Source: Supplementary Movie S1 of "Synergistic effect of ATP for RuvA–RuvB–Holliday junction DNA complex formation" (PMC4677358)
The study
The authors use purified E. coli proteins, not cells. RuvB is a motor protein that works with RuvA on four-way Holliday junction DNA. They test how many RuvBs bind RuvA–junction DNA with no nucleotide, ADP, ATPγS or both. Binding is viewed in zero mode waveguides: holes about 120 nm wide in an aluminium film, designed 5 µm apart, which restrict the observed volume.

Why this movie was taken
It is the example recording of molecules in the nanoholes. Junction DNA carries Cy3 and is fixed in the holes with RuvA; RuvB (S39C mutant, 400 nM, 42% labelled) carries Cy5. Cy3 and Cy5 are excited at 532 and 633 nm and imaged side by side through a dual-view device. The frame has an upper and a lower field; in the matching figure Cy3 is above and Cy5 below, probably the same here. That figure used ATPγS plus ADP; the movie's nucleotide condition, frame interval and scale bar are not given.

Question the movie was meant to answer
Where do Cy3 and Cy5 signals appear, and how does the brightness of each spot behave over time?

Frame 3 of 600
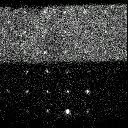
RuvA and RuvB, purified from E. coli, are being watched as they assemble on a four-way Holliday junction, the DNA crossover formed during recombinational repair. In other work, RuvA tetramers grip the crossover and hold its arms open, while ring-shaped RuvB hexamers on two opposite arms use ATP hydrolysis to pump DNA through and move the branch point. Here Cy3 marks the junction fixed in a nanohole and Cy5 marks RuvB, so the test is how many RuvBs a RuvA–junction complex holds. With only 42% of RuvB labelled, a full hexamer would carry about two or three dyes on average, so brightness undercounts subunits.

RuvB is already in many holes: Cy5 spots (taking the lower field as Cy5) lie on a regular lattice with unequal brightness, one far stronger than the rest. That spot probably holds several labelled RuvBs, though adsorbed or clustered protein could look the same. Junction DNA is harder to place, because only a few faint Cy3 spots, some at matching lattice positions, rise above a high background. One frame cannot separate stable binding from brief visits by free RuvB; persistence and stepwise loss of brightness, as dyes bleach or proteins leave, will be more telling.

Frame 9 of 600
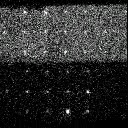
RuvB stays in the same holes over this short interval: the Cy5 lattice persists, and the brightest hole remains far above its neighbours. Retained protein explains that hole better than a chance visit by one free RuvB, although rapid exchange or adsorbed protein could also keep it bright. The fainter holes flicker near the detection limit, where dye blinking, photon noise and RuvB passing through cannot be separated. No spot shows a lasting downward step, so no bleaching or departure can be claimed.

Junction DNA is now easier to place than it was in the first frame, because Cy3 spots recur at lattice positions that largely match the Cy5 holes. The brightest RuvB hole also has Cy3, but no stronger than some other holes. Its extra Cy5 therefore probably reflects more labelled RuvB per junction, or protein stuck off the DNA, rather than many more junctions. Shared holes fit RuvB on RuvA–junction complexes but do not prove contact.

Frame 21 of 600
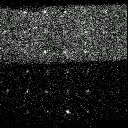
RuvB remains in most of the same holes, but its label has begun to run down in several of them. The brightest hole keeps its lead yet loses roughly a quarter of its Cy5 over the interval. The second strong RuvB hole, in the middle row, falls by about a quarter from around frame 15 and stays lower, and its inner neighbour in that row drops by nearly half near frame 12. Losses at different moments in separate holes fit single dyes bleaching or single labelled RuvBs leaving, and the signal that remains argues against loss of whole assemblies. Several top-row holes hold level meanwhile, so neither the red light nor the focus has simply weakened.

Junction DNA stays clearly marked in the hole beside the brightest RuvB hole, where Cy3 is strong but Cy5 is weak. This mismatch supports the earlier view that Cy5 brightness does not simply follow the amount of junction DNA. Other Cy3 spots fade in and out of single frames, but averaged over the interval Cy3 does not fall.

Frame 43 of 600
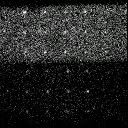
RuvB's labelled signal is running down in the hole that held the most of it. Its Cy5 falls abruptly to about two fifths of its starting level near frame 23 and to about a fifth near frame 39, where it still stands. Loss in stages fits several dyes disappearing at different times, supporting the earlier multi-dye reading. Junction Cy3 does not fall in that hole, so DNA loss does not explain it, and top-row holes that keep most of their Cy5 argue against a general focus loss. Bleaching, RuvB departure or replacement by unlabelled RuvB all remain possible.

The strong middle-row hole loses about another third near frame 28 and then holds. It looks bright in the current frame, but the frames on either side do not, so this is within noise and gives no evidence of fresh RuvB arriving.

Junction DNA also recurs in a middle-row hole farther toward the edge, with almost no Cy5, as in the other holes of that column. Red light is probably weaker there, but an equally outlying hole on the opposite side carries clear Cy5, so missing labelled RuvB is a good possibility.

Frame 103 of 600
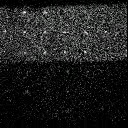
RuvB's Cy5 falls in every loaded hole while most of the junction DNA stays put, so the decline seen earlier in the brightest hole is now field-wide, though uneven. The brightest hole, the strong middle-row hole and a bottom-row neighbour keep less than a tenth of their starting Cy5. The top row still holds roughly half, and one middle-row hole about half, although single frames now show only faint traces. Cy3 still marks the same holes, which argues against DNA loss or a shared focus change.

The likeliest cause is Cy5 bleaching on RuvB that stays bound. The differences between holes are too large for a uniform drop in red light. If 400 nM RuvB is still in solution, rapid exchange should bring fresh labelled subunits, yet no hole regains lasting strong Cy5. Slow exchange or RuvB leaving without replacement would also fit.

Junction label is lost too, but less. In the bottom-row hole beside the brightest RuvB hole, Cy3 drops by about a third in one step near frame 55 and stays there, as expected if one of several dyes bleached. Cy3 in the outer middle-row hole is steady without clear Cy5, strengthening the case for a real junction there.

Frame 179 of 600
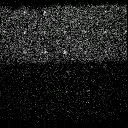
RuvB goes on losing Cy5 hole by hole while junction DNA remains marked. One middle-row hole gives a clear staircase: its Cy5 falls by about a third near frame 116 and by half of the rest near frame 141, two drops of similar size that fit single dyes going dark. A weak signal remains there and in the top row, at roughly a fifth of the start, though it is hard to see in any one frame. The same hole's Cy3 does not change across these drops, so only its partner's label is lost.

The hole that was brightest at the start briefly regains Cy5. Its signal nearly doubles for about 20 frames, from around frame 109 to 129, then falls back, with no change in Cy3. The gain is close to one drop in the staircase, so one dye probably recovered from a dark state, or one labelled RuvB bound and left; the movie cannot say which. No hole regains lasting Cy5, so visible replacement by labelled RuvB is at most rare.

Junction Cy3 is strongest in a top-row hole and in the original brightest RuvB hole, where it falls by about a fifth near frame 165, probably one Cy3 bleaching.

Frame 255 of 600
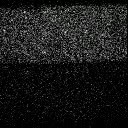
RuvB's remaining Cy5 sinks to about a tenth of its start or less in most holes. Single frames already look dark, but the middle-row hole with the staircase holds a weak level until near frame 234 and then loses it. Labelled RuvB is not visibly refilling these sites, which still fits bleached RuvB that remains bound, or departed RuvB that is not replaced. This does not show that free RuvB is absent: by my rough estimate, at 400 nM a hole this narrow holds well under one free molecule on average, and a diffusing one would probably cross too fast to form a spot.

Junction DNA now loses label in clear, lasting steps. Cy3 falls by about two thirds in one top-row hole near frame 210, by half in the bottom-row hole beside the original brightest RuvB hole near frame 217, and by nearly half in that brightest hole near frame 228. Other holes hold steady over the same frames, so neither focus nor excitation explains it. Because the DNA is fixed and the losses are abrupt and partial, Cy3 bleaching one or two dyes at a time is likelier than DNA release.

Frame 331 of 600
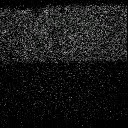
RuvB shows only isolated Cy5 specks in single frames, with at most a faint residue at the holes when frames are averaged. The sites still gain no lasting labelled RuvB, so bleached RuvB that stays bound and departed RuvB that is not replaced remain indistinguishable.

Junction DNA keeps a steadier label than its flicker suggests. Averaged over the interval, Cy3 in one top-row hole and in the original brightest RuvB hole stays at a constant level, and the bottom-row hole beside it holds most of the way at the half level reached earlier. A signal that is steady on average but dips and returns from frame to frame is photon noise on a weak spot, and dyes going dark for many frames are not needed to explain it.

One middle-row hole does change: its Cy3 falls by nearly two thirds in a single step near frame 272 and does not come back. Its neighbours do not fall with it, so a bleached dye, perhaps the last one there, is the best reading; DNA release cannot be excluded for one hole alone. The dim current frame is within the noise.

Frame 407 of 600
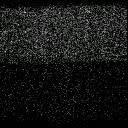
RuvB shows no renewed labelled binding: no Cy5 spot recurs at any hole in single frames, so the choice between bleached, bound RuvB and departed, unreplaced RuvB is unchanged.

Junction DNA loses more of its label, again stepwise. The bottom-row hole beside the original brightest RuvB hole falls to a faint floor near frame 330. That is its third drop of similar size, so it began with at least three Cy3 dyes, and probably several junctions if each carries one. Another bottom-row hole loses about half near frame 340, and the once strong middle-row RuvB hole loses about two thirds of what remained near frame 368.

Other junctions keep their label. The top-row hole that stands out now is the brightest, but a top-row neighbour, the original brightest RuvB hole and several middle-row holes also hold steady levels on average. Holes that have faded settle close to the level of an edge hole that has been equally faint throughout, which is probably weak light from the hole itself. At that floor the movie can no longer tell us whether the DNA, or any RuvB on it, is still there.

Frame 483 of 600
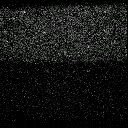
Junction DNA probably remains in several holes, because averaged Cy3 stays well above its surroundings there. The dependable top-row hole keeps a nearly constant level and stands out again now. The original brightest RuvB hole, in the bottom row, holds its earlier level through almost all of the interval, and a middle-row hole is equally steady although single frames show it only faintly. The bottom-row hole's one strong flash is within noise and needs no new DNA, since the junctions were fixed beforehand.

Two other top-row holes lose label. The dependable hole's neighbour falls by about two fifths near frame 435, and one farther along falls by about half at nearly the same time. Their neighbours do not fall with them, so bleaching of individual Cy3 dyes is the likeliest cause.

RuvB shows no lasting return of label. Cy5 specks last only a single frame, including one near the upper part of its field now, so bleached, bound RuvB and departed, unreplaced RuvB remain indistinguishable.

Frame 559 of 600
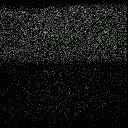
Junction DNA still appears to be held in several holes. The middle-row hole that had been recurring faintly keeps an unchanged average Cy3 level, so its dark gaps are noise on a weak spot and argue against DNA release there. Two other middle-row holes, near opposite edges of the field, are nearly as bright on average.

The dependable top-row hole loses about a third of its Cy3 near frame 503 and then stays at the lower level, where single frames may show only a weak smear. Its drop is small compared with what remains, as expected if one of several dyes bleached. The original brightest RuvB hole, in the bottom row, now holds only about half the Cy3 it had for most of the previous interval. The change came close to frame 480, and because it has lasted, one dye has probably bleached there too.

RuvB gains no lasting label. One slightly larger Cy5 speck in the current frame has no clear forerunner, so it cannot be called new binding. RuvB occupancy remains unreadable.

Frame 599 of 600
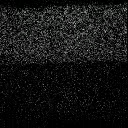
Junction DNA is probably still held in at least several holes at the end. The middle-row hole singled out last time keeps much the same average Cy3 through the last 20 frames, and so does the dependable top-row hole, even though neither shows clearly in the last few single frames. Their average brightness is only about two to three times the frame-to-frame noise, so a few missing frames are expected and no final bleaching is seen in either. A handful of other top- and middle-row holes also remain above background on average. A small Cy3 cluster high in the field now lacks a forerunner and is within the noise.

RuvB gains no recurring Cy5 spot. Over the whole movie, its label disappears well before the junction's, at different times in different holes. That best fits dye-by-dye Cy5 bleaching without lasting visible replacement, though RuvB departure is not excluded. Only the early frames therefore bear on how much RuvB each hole held; later darkness does not mean an empty junction.

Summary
RuvA holds the Holliday junction open and recruits RuvB rings, one or two per junction in cryo-EM (PMC9477746), which in other work use ATP hydrolysis to pump the DNA arms and move the branch point. Here purified junction DNA (Cy3) is fixed with RuvA in nanoholes, and Cy5 reports labelled RuvB. No pumping can be seen, and the nucleotide is not given.

RuvB already occupies many holes, unequally, as the excitation light comes on in the first frames. The richest hole falls in stages to about a fifth of its Cy5 by frame 43, while its junction Cy3 remains. By frame 103 some holes keep less than a tenth, but the top row still keeps about half. Most are near a tenth or less by frame 255. One brief return occurs in the richest hole, around frames 109–129; no lasting labelled RuvB reappears.

Junction DNA keeps its label longer and loses it in steps, many between about frames 195 and 370. Several holes still hold Cy3 on average at the end, though single frames look empty. Bleaching on largely retained complexes best explains this. Loss of RuvB without replacement remains possible. The frame interval is unknown, so frame numbers cannot become rates.

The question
Largely answered. Cy3 and Cy5 appear at matching lattice positions, so junction DNA and RuvB share many holes (frames 3 and 43, taking the lower field as Cy5). Sharing a hole does not prove contact, and one outer column has Cy3 with almost no Cy5. Cy5 brightness varies between holes and only loosely follows Cy3. It falls at different times, and in clear steps in some holes. Cy3 flickers in single frames, but this is mostly photon noise around steady levels. A bottom-row hole loses Cy3 in three similar drops, near frames 55, 217 and 330, so it held at least three dyes. A few such steps do not count RuvB, because overlapping losses hide others and only 42% of RuvB is labelled. Bleaching cannot be separated from departure.

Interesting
1. RuvB is not lastingly replenished after its Cy5 fades. Bound RuvB may exchange slowly, or free labelled protein may be scarce. The 20-frame return in the richest hole is about one dye's worth, so it could be a dye recovering or one RuvB visiting. Good confidence in the observation, low in the cause. Test: vary red exposure and dark intervals, then add fresh labelled RuvB after bleaching.

2. RuvB loading differs between holes, and Cy5 fades faster where it starts brighter, lasting longest in the top row. The brightest hole had no exceptional Cy3, so it could hold a fuller ring, two rings, or adsorbed protein. Stronger local excitation would make dyes both brighter and quicker to bleach, so part of the inequality may be optical. Confident in the pattern, unsure why. Test: change red power, and count bleaching steps at higher labelling, with controls lacking RuvA or DNA.

3. Some holes probably hold several junctions, because Cy3 falls in several similar steps. RuvB per hole would then overstate RuvB per junction. Moderate confidence: the number of Cy3 dyes per junction is not given, and weak light from the holes adds a floor. Cy3 did not rise more where more Cy5 was lost, so energy transfer between them gets no support here. Test: dilute the DNA until most holes lose Cy3 in one step, then count RuvB only in those.

